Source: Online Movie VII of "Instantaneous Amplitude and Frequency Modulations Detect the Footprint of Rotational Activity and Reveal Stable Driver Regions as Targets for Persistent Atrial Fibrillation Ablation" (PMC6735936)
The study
The authors test whether frequency and amplitude changes in a single electrical signal can locate rotational activity during persistent atrial fibrillation, using sheep hearts, pigs, simulations and patients.

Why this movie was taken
It belongs to the ex vivo test set. Sheep developed persistent fibrillation by high-rate atrial pacing; explanted, Langendorff-perfused hearts were stained with the voltage dye Di-4-ANEPPS and immobilised with blebbistatin. The left atrial free wall was filmed from the epicardium. Colour gives action-potential phase (Hilbert transform), so a moving colour band is a travelling wave; a point where all colours meet is a phase singularity. White marks are overlaid detections: either phase singularities or pixels flagged by the single-signal algorithm (not certain which). Black corners were masked for poor light or absent tissue. Printed clock 0 to 5000 ms, about 2 ms per frame; 80 × 80 camera pixels, about 0.43–0.62 mm apart; no scale bar.

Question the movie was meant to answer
What activation patterns cross the mapped surface, and where and when do white marks appear relative to them?

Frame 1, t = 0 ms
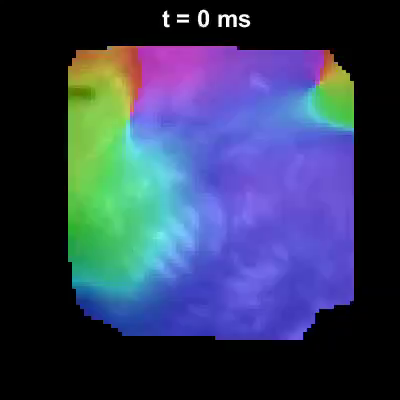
This is the left atrial free wall of a sheep heart, a thin sheet of myocytes coupled by gap junctions. Normally, sodium current depolarises each cell, current passes to its neighbours, and one wave crosses the wall before potassium currents restore excitability. Long-term rapid pacing remodels the atrium, typically shortening refractoriness and adding fibrosis, so waves can break and re-enter tissue that has recovered. Di-4-ANEPPS reports membrane voltage, while blebbistatin stops contraction without stopping excitation. The experiment asks whether frequency and amplitude changes in a single signal can reveal rotation.

The wall is already out of step with itself: a broad central and lower area shares a narrow range of phase, while the tissue along one side is at a different stage of the cycle, with a graded transition between them. Near the upper border, the full phase cycle converges at two places, one on each side, with the phases ordered in opposite senses around them. These could be the pivots of counter-rotating waves, or only brief wavebreaks; one frame shows neither direction nor a completed turn, and Hilbert phase is less reliable at the start of a record. No white detections are present yet.

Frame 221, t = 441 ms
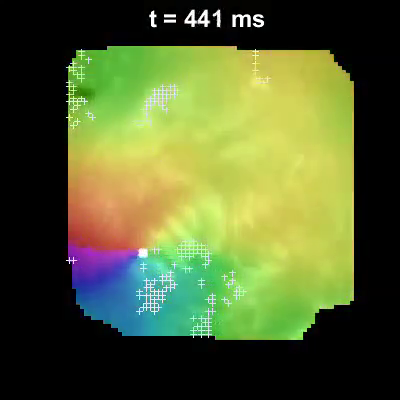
A rotor now drives much of the wall: excitation pivots counterclockwise, seen from the epicardium, around a wandering core. From about 20 ms on, every phase meets at a point that shifts back and forth near the middle, then settles toward the lower left, always with the same phase order around it. Each new front runs from left of the core to below it, to its right and over the top, and distant tissue activates again every 130–140 ms (about 7 Hz), so the wave completes about three turns. An opposite-sense partner appears at the left edge from 210 to 261 ms, and briefly again near 340–350 ms, but closes both times. The opening pair did not persist as a stable couple: the upper-left member is gone by 10 ms, and the upper-right one meets a new opposite singularity and cancels by 70 ms.

The marks are of two kinds. Solid squares sit on the singularities; crosses, probably single-signal flags, gather along and below the core's path and outlast its passage. There, weak depolarisation and irregular timing would be expected to modulate amplitude and frequency. Crosses also appear by 371 ms in the upper wall, where phase is smooth, so they do not mark the pivot alone.

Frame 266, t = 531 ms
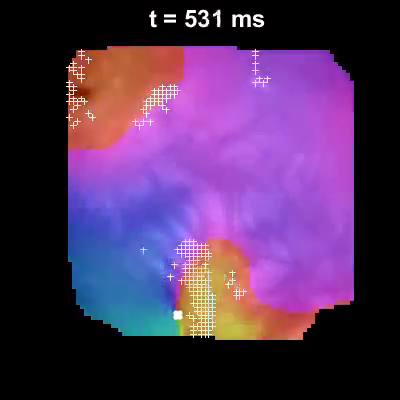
The rotor keeps turning counterclockwise and makes roughly half a turn in 90 ms while its core starts to move. Tissue entering a new cycle lies first left of the core, then below it by about 500 ms, then to its right. The core barely moves until 471 ms, then slides about 7–10 mm toward the lower border. Beside it, phases crowd into a narrow strip by 531 ms, probably where conduction is slow or blocked, so the pivot may be skirting poorly excitable tissue.

The upper left corner also starts its next cycle early, while tissue between it and the core lags. That wave may enter from outside the field or break through from deeper layers, so the visible rotor does not pace the whole wall alone.

Crosses left of the core's new path disappear by 501 ms and a dense column fills in to its right by 531 ms; the upper clusters persist without a pivot.

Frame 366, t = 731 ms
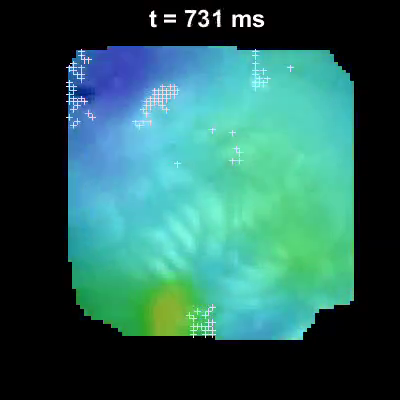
The rotor completes one more turn and then leaves the mapped wall, so that nearly all the tissue is activated almost in step. Through 631 ms the front still runs counterclockwise, from above the core to its left, below and right, with local phase repeating after about 130 ms, slightly faster than earlier. The core climbs 7–11 mm along the phase step: between 541 and 561 ms it shifts upward through a brief extra pair of singularities, and it peaks at about 621 ms. It then runs down the same line and off the lower border after 671 ms. Such a path, with a sharp phase step beside it, suggests turning around a line of slow or blocked conduction. A second short-lived pair flashes to its right at 571–581 ms.

By 661 ms the upper-left wave has spread well down the left side, and a second early site appears at the right edge. By 701 ms the tissue left of the core has begun its next cycle after 105–115 ms. That wave probably excited it early, closing the re-entrant path or pushing the core out; drift off the lower border would look similar. A small patch at that border activates last.

The square vanishes with the pivot and the column of crosses shrinks to a remnant, yet the upper clusters persist, again without local rotation.

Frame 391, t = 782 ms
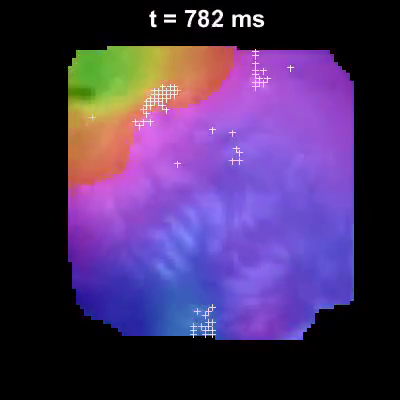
The left atrial wall is now activated by a broad wave that spreads from the upper left, without re-entry. By 762 ms a patch against the upper border starts its next cycle while the adjacent left edge still lags. This makes entry from that edge unlikely, leaving breakthrough from deeper layers or entry across the upper border. The remaining tissue advances smoothly through its cycle, and the patch at the lower border still trails.

The front runs along the upper border at an apparent 0.5–0.7 m/s and spreads down the left side, but it crosses the oblique band of crosses at only about 0.2 m/s, where it becomes notched. Fibrosis, fibre orientation or incomplete recovery could slow conduction there. That band may therefore flag delayed conduction rather than a pivot; no square appears.

Crosses at the left edge nearly all vanish just after the front passes, perhaps because the algorithm updates with each activation.

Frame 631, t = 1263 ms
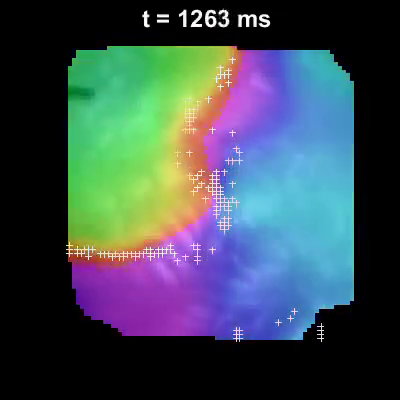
The upper-left source now paces the wall repeatedly, and no lasting rotor returns. Its tissue activates again at about 850, 980, 1098 and 1212 ms: one short cycle of about 95 ms, then 115–130 ms (about 8 Hz). At 862 and 1102 ms the earliest patch fills the corner, so entry from beyond the left edge, which I discounted earlier, is possible again alongside breakthrough or hidden re-entry.

The right side follows progressively later, its lag growing from roughly 0.6 to 0.8 of a cycle. From 1102 ms the delay concentrates in a mid-wall strip, and at 1182 ms the right side contains the last tissue to activate. Myocytes there are probably excited before full recovery, or through fibrosis, so conduction slows.

Two brief wavebreaks come with this delay. After the short cycle, a pair of squares flashes on the upper-left band of crosses at 822–842 ms. At 1062–1092 ms another pair brackets a lower-central pocket a few millimetres wide that appears to miss the passing beat. Both pairs close within about 30 ms, before any turn.

Crosses build a dense column along the strip by 1182 ms, when no square is there, supporting delayed conduction as a trigger. A lower-left row appears before the 1263 ms front reaches it, while the old upper-left band is gone by 942 ms. Crosses in the masked corner cannot be interpreted as tissue activity.

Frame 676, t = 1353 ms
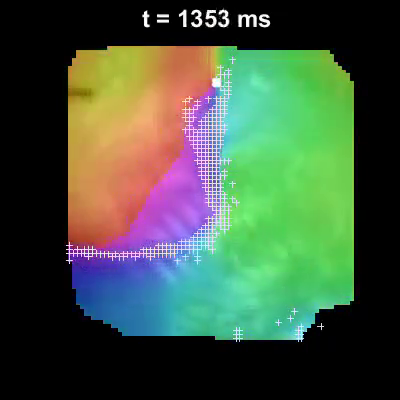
The wave from the upper left now breaks along the mid-wall strip instead of crossing it evenly. By 1283 ms it gets through near the upper part of the strip and spreads right at roughly 0.25–0.45 m/s, while a second front rounds the lower end. Between them, excitation stalls. A pair of squares appears at 1293 ms, separates by about 4–5 mm, and has closed by 1353 ms, after the two fronts have joined to the right. This fits brief local block, probably in incompletely recovered or fibrotic myocytes, rather than a lasting rotor pair.

A third square near the upper border persists. Above it the front creeps from right to left between about 1285 and 1344 ms, part of a counterclockwise turn. Pivoting may therefore be returning, but the next upper-left wave, begun by 1333 ms, meets it there and is what excites the tissue left of the square, and a large activation delay alone can create a singularity.

Crosses now fill a wedge and a lower-left row, tracing the corner where activation lags. They cover far more tissue than the squares, strengthening the link to delayed conduction.

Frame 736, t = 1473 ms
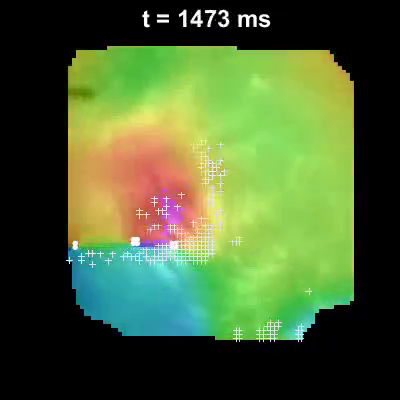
The upper-left source loses its lead, and the next excitation starts along the lower wall. Lower-left tissue begins a new cycle by 1413 ms, with the lower-right corner close behind. Most of the right side and upper wall follow almost together by 1453 ms, leaving the old wedge last. Fronts then close on the wedge from above and both sides, and only a small central patch still lags at 1473 ms. The lower front may be the previous wave emerging late through slow tissue, which would allow re-entry around the wedge, or a separate entry or breakthrough.

The upper square gains a partner by 1373 ms; they draw together and are gone by 1413 ms, so the half-turn I suspected did not become a lasting rotor. New squares stay along the lower row, where phase jumps by nearly half a cycle. No turn is completed around them, favouring a line of block.

Crosses on the mid-wall strip thin once that step evens out, but stay dense at the wedge's lower corner. Those inside the wedge appear by 1393 ms, before it activates last.

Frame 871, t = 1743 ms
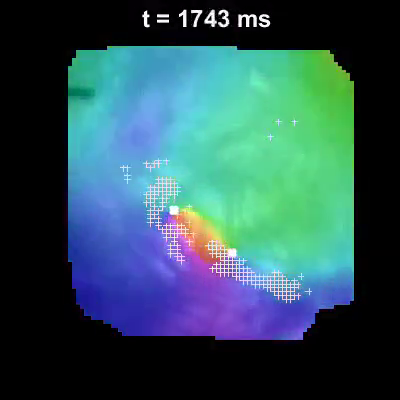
The lower wall now leads successive cycles, and its waves wrap around a slow central strip in a possible figure-of-eight. The lower-row phase step shrinks, and its two squares, which had lasted about 150 ms, draw together and are gone by 1563 ms; the lower wall is re-excited from its border at about 1525 ms, not from the wedge. Tissue along the lower border stays ahead, with a site right of its centre leading at about 1630 ms, while the wedge still lags. The right side cycles about every 120–130 ms.

From about 1680 ms a pair of squares brackets the strip, separates to roughly 8–12 mm by 1703 ms, and barely moves through 1743 ms. Phase order implies propagation clockwise around the left end, counterclockwise around the right, then back through the strip toward the lower wall. The returning front crosses at only about 0.1 m/s, probably through incompletely recovered or fibrotic myocytes. This strengthens the earlier suggestion of re-entry around the wedge, but re-excitation of the lower wall is not shown, so delayed activation from an independent lower source remains possible.

Crosses outline the wedge's lower edge from 1603 ms, after one pair of squares has closed there and before the next forms, so the single-signal flag may mark vulnerable slow tissue.

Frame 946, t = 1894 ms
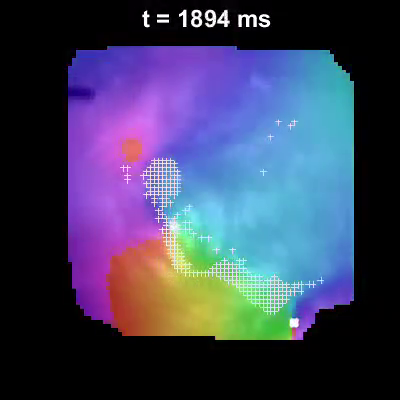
The central strip now sustains what looks like figure-of-eight re-entry: its slow wave re-excites the lower wall twice. Lower tissue starts new cycles at 1764 and about 1864 ms, both times beside the strip just after it depolarises. The excitation then spreads leftward at about 0.4–0.6 m/s by 1894 ms. This supplies the re-excitation missing earlier and shortens the cycle to 100–110 ms, though a lower breakthrough locked to the same rhythm could look alike.

The left pivot turns clockwise and wanders only about 4–5 mm, perhaps anchored by fibrotic or poorly excitable tissue. Its counterclockwise partner first approaches to about 4–6 mm, then is replaced: at 1814 ms a new pair opens on the strip's outer end, its clockwise member cancels the old right pivot by 1824 ms, and the surviving counterclockwise one slides to the lower border. The exit shifts rightward with it, and the lower-right corner, once leading, now lags behind an abrupt step, suggesting block.

Crosses covered that outer path before the square arrived and now outline the strip, so they mark its slow return path more than the pivots. A small upper-left spot leads its neighbours in both cycles, possibly a breakthrough.

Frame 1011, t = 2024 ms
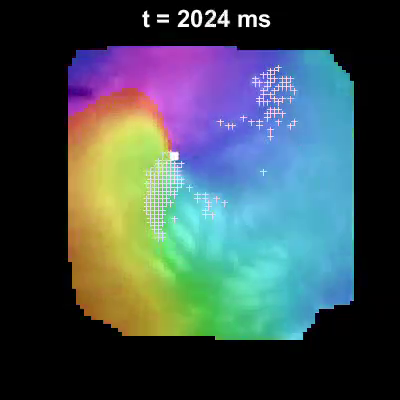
Figure-of-eight re-entry gives way to a single clockwise rotor as the right-hand pivot leaves at the lower border by 1914 ms. The surviving wave climbs the left side, crosses the upper wall at roughly 0.4–0.6 m/s by 1934 ms, then returns through the strip to re-excite the left side by 2004 ms, about 110 ms after its last cycle. A separate front from the lower-right corner appears to join it, so that corner recovered or received another input.

The core first slides down the strip, then is found 10–14 mm higher by 1984 ms, where it stays. This suggests turning around a line of block rather than a fixed point, though closely spaced phases could make the singularity jump. The upper-left spot leads a third time, so breakthrough may be aiding the turn.

Crosses vanish from the lower arm as its phase step evens out, but persist along the probable line of block. An upper-right cluster appears after the front passes, without a pivot.

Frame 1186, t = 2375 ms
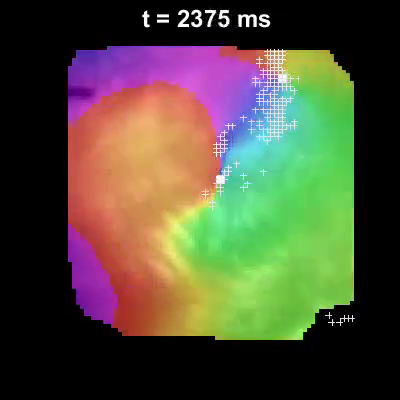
A single clockwise rotor now persists in the left atrial wall for about three turns. Left-side tissue returns to similar phase at 2024, 2144, 2255 and 2375 ms, a cycle of 110–120 ms, and phase order around the core never changes. The core drifts rightward, loops within about 3–4 mm from 2084 to 2255 ms, then is 5–7 mm higher at 2315 ms and back down by 2375 ms. With a near half-cycle phase jump beside it, this again suggests turning around a line of block.

The wave reaches the right side later each turn: its lag behind the left grows from roughly 0.6 to 0.7 of a cycle. Incomplete recovery or fibrosis probably slows conduction there. A square with opposite phase order flickers at the upper-right border in each of the last two turns, first at about 2164–2194 ms and again from 2264 ms, and moves a few millimetres into the wall by 2345 ms. There excitation seems to curl leftward along the border, so the rotor may be acquiring a counter-rotating partner, though repeated wavebreak remains possible.

Crosses already lay beside this site at the start of the interval and formed a dense column by 2204 ms, again flagging delayed conduction. The left patch clears by 2144 ms as the core shifts away.

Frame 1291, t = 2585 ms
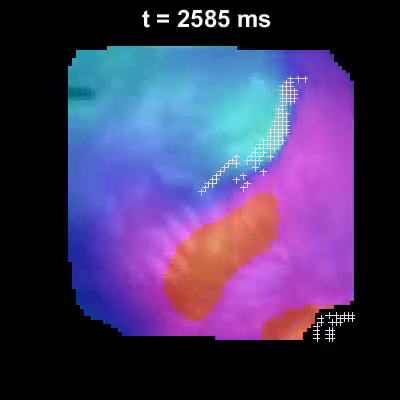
The clockwise rotor and its upper-right partner now complete about one figure-of-eight circuit before it is interrupted. A wave crosses the upper-right strip left to right by 2405 ms, emerges by 2445 ms, curls around both ends by 2485 ms, and re-enters the strip by 2545 ms. The pivots stay roughly 7–14 mm apart until 2555 ms, then close on each other within about 25 ms. The right side's cycle lengthens from about 120 to 140 ms, while the left side stays near 120 ms.

The second crossing slows and does not emerge: by 2585 ms both squares are gone, and the right side nears its next cycle without having been excited from the strip. Incomplete recovery or fibrosis probably blocked it.

Lower-central tissue starts cycles early at 2445 and 2585 ms, apart from the strip's exit, suggesting breakthrough or hidden re-entry. Such an input could also explain the right side's growing "lag", which I attributed to slow conduction.

Crosses narrow along the strip but outlast both pivots, again marking delayed conduction.

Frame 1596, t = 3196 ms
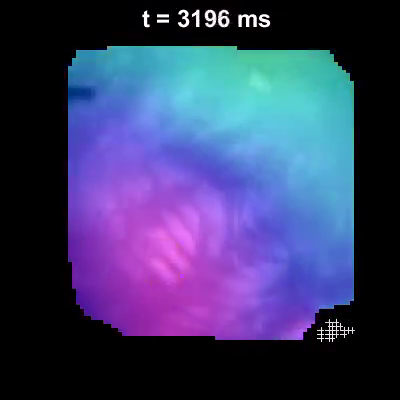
The strip runs one more figure-of-eight circuit, then lets go, and the wall settles into a repeating wave from lower-central tissue with no rotation on the visible surface. The lower-central wave of 2585 ms rounds both ends of the strip, and a new pair of pivots brackets it from 2615 ms, so re-entry had not ended as I suggested. The returning front enters the strip from above at about 2650 ms, crosses at roughly 0.15–0.25 m/s, leaves below at about 2690 ms and is followed at once by lower-central tissue at about 2700 ms, which fits re-excitation through the strip. The next front, from about 2755 ms, does not get through; the pivots close and are gone by 2786 ms. Only a phase step and crosses remain, and by 2886 ms both are gone.

After that, lower-central tissue leads without help from the strip, at about 2840, 2962, 3090 and 3200 ms (110–130 ms per cycle, about 8 Hz). Its surroundings follow in rough rings, and the upper wall activates 30–55 ms later, an apparent 0.4–0.7 m/s without a localized delay. Repeated breakthrough or a focal source now looks likelier, though re-entry hidden in deeper layers could feed this site, which shifts about 5 mm leftward and then 7–10 mm toward the lower border.

The crosses' loss as the step evens out again links them to delayed conduction. Those in the masked corner persist regardless, and a square even flashes there at 3166–3186 ms, so marks can arise without usable tissue signal.

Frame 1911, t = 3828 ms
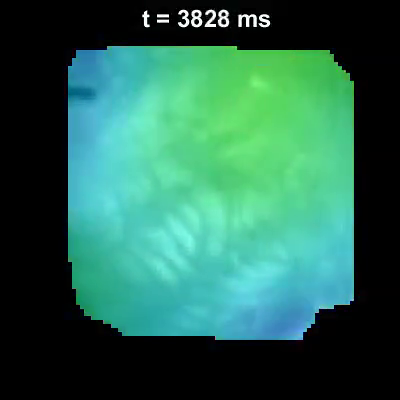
Organised, non-rotating conduction continues over the visible left atrial wall, but the lower source falters once. Lower-central tissue, last active at about 3200 ms, waits about 150 ms before its next beat at 3352 ms, then cycles every 126–135 ms (about 7.5 Hz), slightly slower than before.

Waves still run from the lower wall toward the upper right. The leading edge of a new cycle crosses the wall diagonally at 3507 ms, and the next one occupies only the lower border at 3617 ms. These edges look abrupt only because the phase scale wraps there; they are not block. After the pause, early tissue spans that border instead of a small ringed site, so entry from beyond it rivals the breakthrough I favoured. By 3828 ms the lower-right corner and upper-left edge lead and the remaining delay is smaller, so two inputs may be sharing the wall.

No squares appear in this stretch, and the masked-corner crosses, which I said persisted regardless, are gone by 3307 ms. The single-signal detector's silence during smooth conduction fits sensitivity to delay or disorder, but cannot show rotor specificity.

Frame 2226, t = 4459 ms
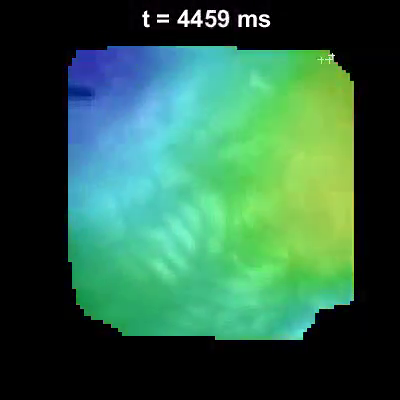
The upper-left input takes over the left atrial wall again, driving non-rotating waves down and to the right. At 3828 ms the lower-right corner slightly led the upper left; by 4459 ms it trails by roughly 0.2 cycle, though it still leads its neighbours. At 4248 ms the new cycle has begun only along the left edge, fitting entry from outside the field, although local breakthrough is possible.

The upper left cycles at about 123 ms but the right edge at 131–133 ms, so the right edge's lag grows from roughly 0.2 to nearly 0.5 cycle. The phase gradient stays smooth, and that delay across the field implies about 0.5–0.8 m/s, so weakening of the second input probably explains the change better than local slowing.

No squares appear. Three crosses sit at the upper-right mask edge from about 3948 ms, beside late-activating tissue; without local disorder, they could reflect weak edge signal.

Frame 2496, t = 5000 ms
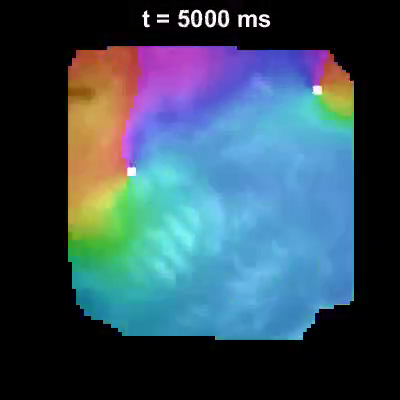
The left atrial wall loses its simple upper-left drive as a second input returns on the right, so that waves converge on the central-right wall. The lower-right corner is well ahead of the tissue beside it from about 4500 ms, and by 4660 ms the upper-right corner and right edge also lead, so the weakening of the second input I suggested last time was temporary. The central-right myocytes activate last, enclosed by earlier tissue, and their lag behind the upper left grows from roughly 0.3 to 0.5 cycle. In the last beats the fronts close on them from all sides and meet at about 4800 and again at 4940 ms, as colliding waves do, with incomplete recovery probably adding delay in the later one.

Through 4990 ms the phase map stays smooth and holds no singularity. At 5000 ms two squares suddenly appear roughly 22–32 mm apart, beside the left edge and the upper-right corner, with opposite phase orders. Phase there has jumped far more than in a normal 10 ms step, and part of the wall runs backward, so this is most likely an edge effect of the Hilbert transform rather than a new figure-of-eight.

The corner crosses are gone by 4549 ms, and none accompany the squares, as expected if no real disturbance occurred.

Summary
Coupled atrial myocytes pass excitation from cell to cell, and a wave can re-enter wherever tissue recovers before a delayed front returns. A counterclockwise rotor, cycling at about 130–140 ms, wandered over this wall for nearly five turns, until it ran off the lower border after 671 ms as a wave from the upper left spread across. That input then drove repeated waves; delay grew mid-wall, and the waves broke there around 1293 ms. From about 1680 ms a slow central strip probably sustained figure-of-eight re-entry, which became a single clockwise rotor by 1914 ms, cycling at 110–120 ms. A partner flickered at the upper-right border from about 2164 ms and settled in by 2345 ms. One figure-of-eight circuit blocked at 2585 ms, a second ran from 2615 ms, and re-entry ended by 2786 ms. Smooth waves followed at roughly 7.5–8 Hz, first from lower-central tissue, then from inputs near the edges, which finally collided in the central-right wall, so rapid drive outlasted visible rotation.

The singularities at 0 and 5000 ms should not be counted. The two maps resemble each other and phase jumps abnormally beside both, as a Fourier-based Hilbert transform could produce by joining the record's two ends.

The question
Largely answered for activation, less so for the detector. Activation alternated between wandering rotors, figure-of-eight re-entry along slow strips, and broad waves from edges or possible breakthrough sites. Squares sat where phases converged, as at both ends of the strip at 1743 ms, but brief pairs near 832, 1072 and 1293 ms completed no turn, as expected where block makes phase discontinuous (PMC13705599). Crosses, probably the single-signal flags, covered more tissue. Through 2900 ms about 70% of them lay within 2–3 mm of a site that a singularity occupied within 150 ms before or after, against 14% expected by chance, so they follow the pivots' recent and coming paths. About 70% also lay in the steepest tenth of phase gradient. Pivots form where delay is steep, so this movie cannot say which the crosses detect. They also appeared in a non-rotating wave at 782 ms and disappeared during smooth conduction. The marks' identity is unconfirmed, and masked-corner marks at 2585 and 3176 ms show that they can arise without usable tissue signal.

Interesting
1. Slow conduction moves. The delay strip lies mid-wall at 1283 ms, lower-centrally at 1743 ms and upper right at 2585 ms, yet later waves cross the wall smoothly. Block may depend on rate, direction and recovery more than on fixed scar (moderately sure). Pacing the same heart from several sites and rates, then aligning maps with fibrosis histology, would test this.

2. Fast drive persists without visible rotation. From about 2786 to 4990 ms no singularity appears in usable tissue, yet waves still arrive at 7.5–8 Hz. Breakthrough, a focus, or re-entry deeper or outside the field could supply them (sure of the rhythm, unsure of the source). Simultaneous endocardial and wider epicardial mapping could distinguish these.

3. Crosses sometimes precede pivots, but not as a rule. In the upper right they appear by about 1964 ms, some 200 ms before the first square there, whereas on the central strip they form by 1603 ms, between two pairs of squares. Overall, they lie near past and coming pivot sites about equally often. They may mark tissue prone to repeated wavebreak (tentative; analysis windows could blur timing). Comparing lead times with time-shifted controls across hearts, then pacing flagged sites, would test this.

